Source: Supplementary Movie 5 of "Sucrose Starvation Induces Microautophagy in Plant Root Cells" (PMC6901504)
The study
The authors examine autophagy in Arabidopsis root cells and tobacco BY-2 cells deprived of sucrose. They use E-64d, an inhibitor of papain-family proteases, and the membrane dye FM4-64, and compare wild type with autophagy-gene mutants.

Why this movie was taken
It looks at a living root cell of the Arabidopsis T-DNA mutant atg7-2, which lacks ATG7, an E1-like protein of the autophagy conjugation systems, under sucrose starvation with E-64d. By the general methods, seedlings were pre-stained with FM4-64 and the dye washed out so that it marked the tonoplast (vacuolar membrane) before treatment. Single greyscale confocal panel, taken to be FM4-64 fluorescence (channel not stated). Twenty frames, about 0.2 s apart, clock 0.0 to 3.8 s, played at real speed. Scale bar 5 µm. Treatment duration is not given for this movie.

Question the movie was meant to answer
In this mutant, where in the cell is the FM4-64-labelled material, and how does it behave over a few seconds?

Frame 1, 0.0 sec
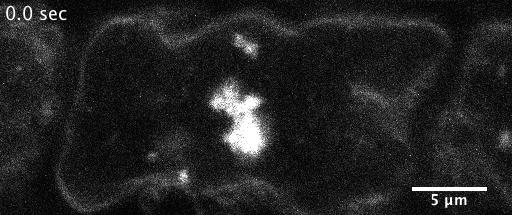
A vacuole fills most of this root cell: its tonoplast, marked by FM4-64, runs as a thin, faint line around a large dark lumen, with cytoplasm squeezed outside it. Plant vacuoles are the cell's lytic compartment. During sugar starvation, macroautophagy normally wraps cytoplasm in a double membrane, which fuses with the tonoplast and releases its cargo for digestion. ATG7 activates ATG8 and ATG12 for the conjugation reactions that build those membranes, so atg7-2 should lack this route. E-64d blocks papain-type proteases, so whatever still reaches a lytic compartment should persist. Because the dye was loaded onto the tonoplast beforehand, labelled material inside the vacuole could be tonoplast-derived, as in microautophagy.

At this moment the cell already holds a lobed cluster about 5 µm long, far brighter than the tonoplast, apparently within the lumen and clear of its edge. The lobes suggest several bodies stuck together, probably densely packed membrane. A smaller body lies near one side of the tonoplast and a punctum sits at the opposite side. A fainter fold near one end is probably tonoplast seen obliquely, or a strand. One optical section cannot exclude a cytoplasmic pocket or strand holding the cluster; free jostling would favour the lumen, whereas tethered or directed movement would favour cytoplasm.

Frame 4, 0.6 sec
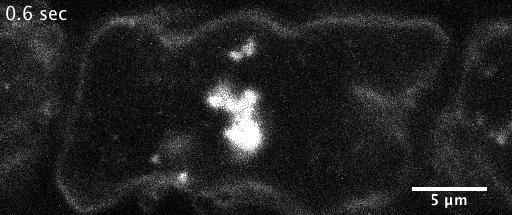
The smaller body is tumbling while it dips into the lumen and comes back. Over 0.6 s its long axis swings from one diagonal through roughly parallel to the nearby tonoplast and on to the opposite diagonal. Its centre moves about 0.8 µm away from that tonoplast by 0.4 s and then partly returns, leaving a net shift of only 0.4 µm. Its changing two- or three-lobed outline suggests that several joined pieces are also rolling through the optical section, though flexible links between them would look similar. Such reorientation and to-and-fro travel fit thermal motion of a micrometre-sized particle in watery vacuolar sap. They favour a body free in the lumen over one held in a narrow cytoplasmic strand, without excluding a loose tether.

The large cluster only shifts and rocks slightly, and its lobes stay joined. That is expected of a free aggregate this size, because rotational diffusion falls steeply with size, so its near-stillness does not show that it is anchored. The tonoplast hardly changes, and the punctum on its opposite side stays put, probably attached to the membrane or in the adjoining cytoplasm.

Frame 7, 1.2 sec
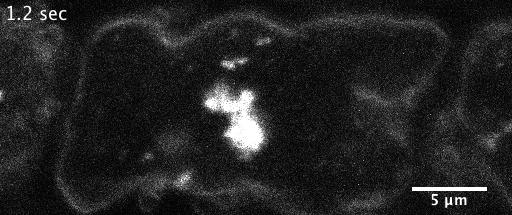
The smaller body now drifts as well as tumbles, moving about 1 µm from the nearby tonoplast toward the large cluster in 0.6 s. Thermal diffusion in watery sap could carry a submicrometre particle that far, and the body crosses open lumen with no visible track or enclosing membrane. This strengthens the case for material inside the vacuole, although sap flow or a loose tether could contribute. Its outline thins from compact lobes to a slanted pair, probably because it is rotating and leaving the optical section; motion during line scanning could exaggerate the slant.

A second small body appears abruptly between it and the tonoplast at 1.2 s. It may have risen from another depth or separated from the first body's trailing end; one plane cannot tell.

The large cluster rocks slightly without shedding or gaining a lobe, so its parts probably adhere firmly. The tonoplast beside these bodies shows no inward budding, so the movie does not reveal how the material entered. The punctum on the opposite side elongates but remains at the membrane.

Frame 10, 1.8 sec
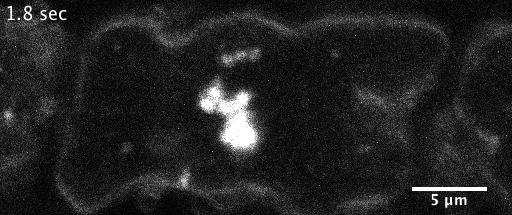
The small bodies now look like parts of one chain. Over 0.6 s the slanted pair and the body behind it line up as a continuous rod by 1.6 s, then swing flatter as three dimmer beads spanning about 2 µm at 1.8 s. I therefore revise the last note: the "second body" was probably a third bead whose link lay out of focus, although a chance encounter and sticking, or mere overlap, would look similar. Such bending and rolling suits a flexible string of vesicles or membrane fragments in vacuolar sap.

The large cluster also drifts about 0.4 µm as one piece. It rolls slightly, bringing a blurred upper lobe into focus as a separate round body, so it is mobile but cohesive. Fainter puncta wander elsewhere in the lumen, one by over 1 µm, with no shared direction, which favours diffusion over streaming. The punctum at the tonoplast pivots upright while its base stays put, supporting attachment there; nothing is seen pinching off.

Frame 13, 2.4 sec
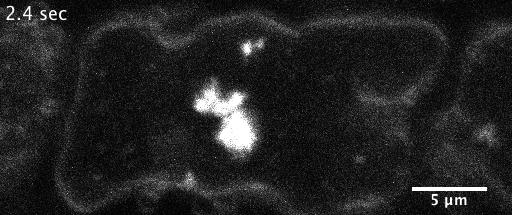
The chain keeps writhing and has now reversed its drift. Having earlier moved toward the large cluster, it travels about 1 µm away from it, back toward the nearby tonoplast, which fits undirected diffusion in vacuolar sap better than steady transport. Its three beads stay in line at 2.0 s, bend into a bright bead with a curved tail at 2.2 s, and shorten to a bright bead beside a dimmer one at 2.4 s. Probably the string is folding or tipping toward the optical axis, so that beads overlap and brighten; a bead leaving the section or detaching is also possible.

The large cluster moves only about 0.2 µm, continuing in the direction of its earlier drift, and keeps its lobes, so its parts still adhere. Two of the faint puncta in the lumen fade from view, most likely by diffusing out of focus rather than by digestion within such a short time. The punctum at the opposite tonoplast dims somewhat and slides about 0.3 µm along the membrane at almost unchanged height, still attached and showing no release into the lumen.

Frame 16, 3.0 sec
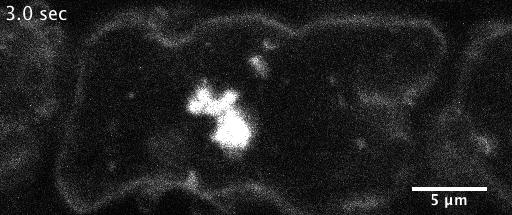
The chain probably unfolds again. From 2.4 to 3.0 s its bright bead swings about 1–1.3 µm back into the lumen, reaching deepest at 2.8 s, while the dimmer bead stays nearer the tonoplast. Their spacing widens from about 0.85 µm to a peak near 1.6 µm at 2.8 s and is about 1.4 µm at 3.0 s. The bright bead also dims and stretches into a slanted pair, so three parts can again be made out. That supports the earlier reading that beads had overlapped by folding or tipping, rather than being lost. The gap behind the pair now looks dark, however, so the link is either out of focus or has parted. This second reversal of drift again suits thermal motion in vacuolar sap, with no sign of steady pulling on the chain.

The large cluster behaves differently. It slides another 0.4 µm, its third interval in a row toward the end of the vacuole away from the fold. That makes about 1 µm in 1.8 s with hardly a backward step, more persistent than its own small jitter would predict, so slow sap flow or a loose tether probably contributes. It also rocks by roughly 7° at 2.6–2.8 s and partly swings back, its lobes still joined. Faint puncta elsewhere in the lumen reappear and jitter by up to about 1 µm, consistent with small particles moving through the optical section. The punctum at the opposite tonoplast remains attached, and no inward budding is visible.

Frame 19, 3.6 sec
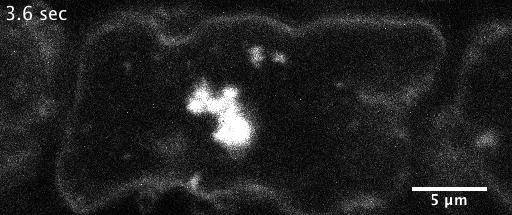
The small bodies still behave as a flexible chain. The third bead closes on the slanted pair, their spacing shrinking from about 1.4 to 1.0 µm by 3.4 s, when the three form a V that seems joined at its lumen-facing end. By 3.6 s the pair is compact and the third bead lies about 1.5 µm to its side, the line between them now roughly parallel to the nearby tonoplast. This weakens the idea that the link had parted at 3.0 s; it was probably out of focus, although chance approach of separate bodies would look similar.

The large cluster stops its long-axis drift and only rocks, turning about 7° and most of the way back with its lobes kept, while the punctum opposite pivots on the tonoplast without release. Mobility clear of the tonoplast therefore still favours placing most of the bright FM4-64 material in the vacuolar lumen. If this atg7-2 cell lacks ATG7 function, such material can be present without ATG7-dependent conjugation. Microautophagy is one possible route, but it is not always independent of ATG7: enclosure of light-damaged chloroplasts can fail in atg5 and atg7 mutants (PMC7226842), yet NBR1-coated chloroplasts still enter vacuoles of atg7 (PMC10156165). Entry is not seen here.

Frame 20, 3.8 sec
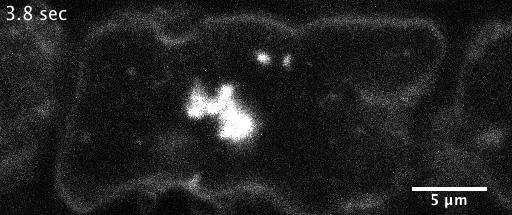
The large cluster now turns as one body, faster than at any earlier moment, which argues strongly against rigid anchoring. In 0.2 s it rotates by about 13°, against 7° at most in any earlier step: its large end swings about 0.6 µm while the smaller lobes at the other end swing roughly 0.3–0.4 µm the opposite way, all still joined. I estimate thermal rotation of an aggregate this size in watery sap at about 4–6° per 0.2 s, so gentle sap flow may contribute, and a loose tether remains possible.

Near the tonoplast, the two small bodies shift about 0.5 µm together, keeping their spacing near 1.6 µm. This supports an unseen link, although shared local flow would also carry them together. The one nearer the cluster looks brighter and rounder, probably as its parts overlap or come into focus.

The opposite punctum stays on the tonoplast without release. Across 3.8 s, therefore, most bright FM4-64 material behaves as cohesive, mobile aggregates, most probably in the vacuolar lumen; its origin and entry route remain unseen.

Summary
FM4-64, loaded onto the tonoplast before sucrose starvation, outlines a large vacuole in this atg7-2 root cell. Most of the label is concentrated inside that outline. E-64d blocks papain-type proteases, so membrane-rich material reaching the lumen would probably break down slowly and persist.

At 0.0 s the lumen already holds a lobed cluster about 5 µm long and a smaller body. The smaller body tumbles by 0.6 s and drifts about 1 µm toward the cluster by 1.2 s. It appears as a three-beaded chain at 1.6–1.8 s, retreats by 2.4 s, then bends and spreads until 3.8 s. The cluster moves more slowly: it drifts about 1.2 µm overall by 3.0 s, mostly in one direction at 1.2–3.0 s, while turning by some 15–18° with back-and-forth rocking. It then turns a further 13° at 3.6–3.8 s, keeping its main lobes joined. Faint puncta wander in the lumen, while one punctum stays on the tonoplast. Thermal motion can explain the small bodies; the cluster's one-way drift probably adds slow sap flow or a loose tether. The chain meanwhile moves the opposite way along the cell, so no single uniform flow carries everything. No body is seen entering, fusing or being digested.

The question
The movie answers this well for location and short-term behaviour in this one cell. Besides the thin tonoplast, most bright FM4-64 material lies within the vacuolar outline, clear of its edge (all frames). It moves as cohesive aggregates without a shared track: the small chain reverses direction (after 1.4, 2.4 and 2.8 s), and the cluster drifts and rotates (0.0–3.0 and 3.6–3.8 s). One optical section cannot fully exclude a cytoplasmic pocket or loose tether.

The movie answers only partly what this means. If ATG7 function is absent, such accumulation does not require it, although one cell cannot show whether the amount is normal. Microautophagy is plausible, but entry is unseen, and in Arabidopsis microautophagy can need ATG5 and ATG7 (PMC7226842) or proceed without ATG7 (PMC10156165), depending on the cargo. This movie contains no wild-type or untreated comparison. In the study's atg5-1 and Venus-VAM3 marker-line movies, similar large clumps are also present but touch tonoplast or strands, and move less than 0.3 µm in 4–5 s. Contact with membrane may therefore set their mobility, although genotype, size and cell also differ.

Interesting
1. The lumenal bodies stick together, as a chain and a cluster that seem not to come apart. Undigested membrane surfaces or proteins may be adhesive, or the bodies may have entered already joined. Cohesion is fairly certain for the cluster and likely for the chain, its cause unknown. Fast z-stacks and electron microscopy could show the links, and an E-64d washout whether they loosen.

2. The punctum opposite the small bodies pivots and shifts about 0.7 µm along the tonoplast over 3.8 s without release. It could be a membrane fold, a nascent bud or a docked endosome. Attachment is likely, identity uncertain. Minutes-long imaging with tonoplast and endosome markers would distinguish these.

3. The tonoplast fold near one end of the vacuole changes gradually: its lumen-side limb starts steeply tilted and settles into a flatter, smoother arc by 2.4–3.8 s, parts of it shifting about 0.4 µm. Cytoplasmic streaming or a moving strand may reshape it, though a small focus shift could look similar. I have low confidence in true remodelling; volumetric imaging with and without an actin inhibitor would test it.

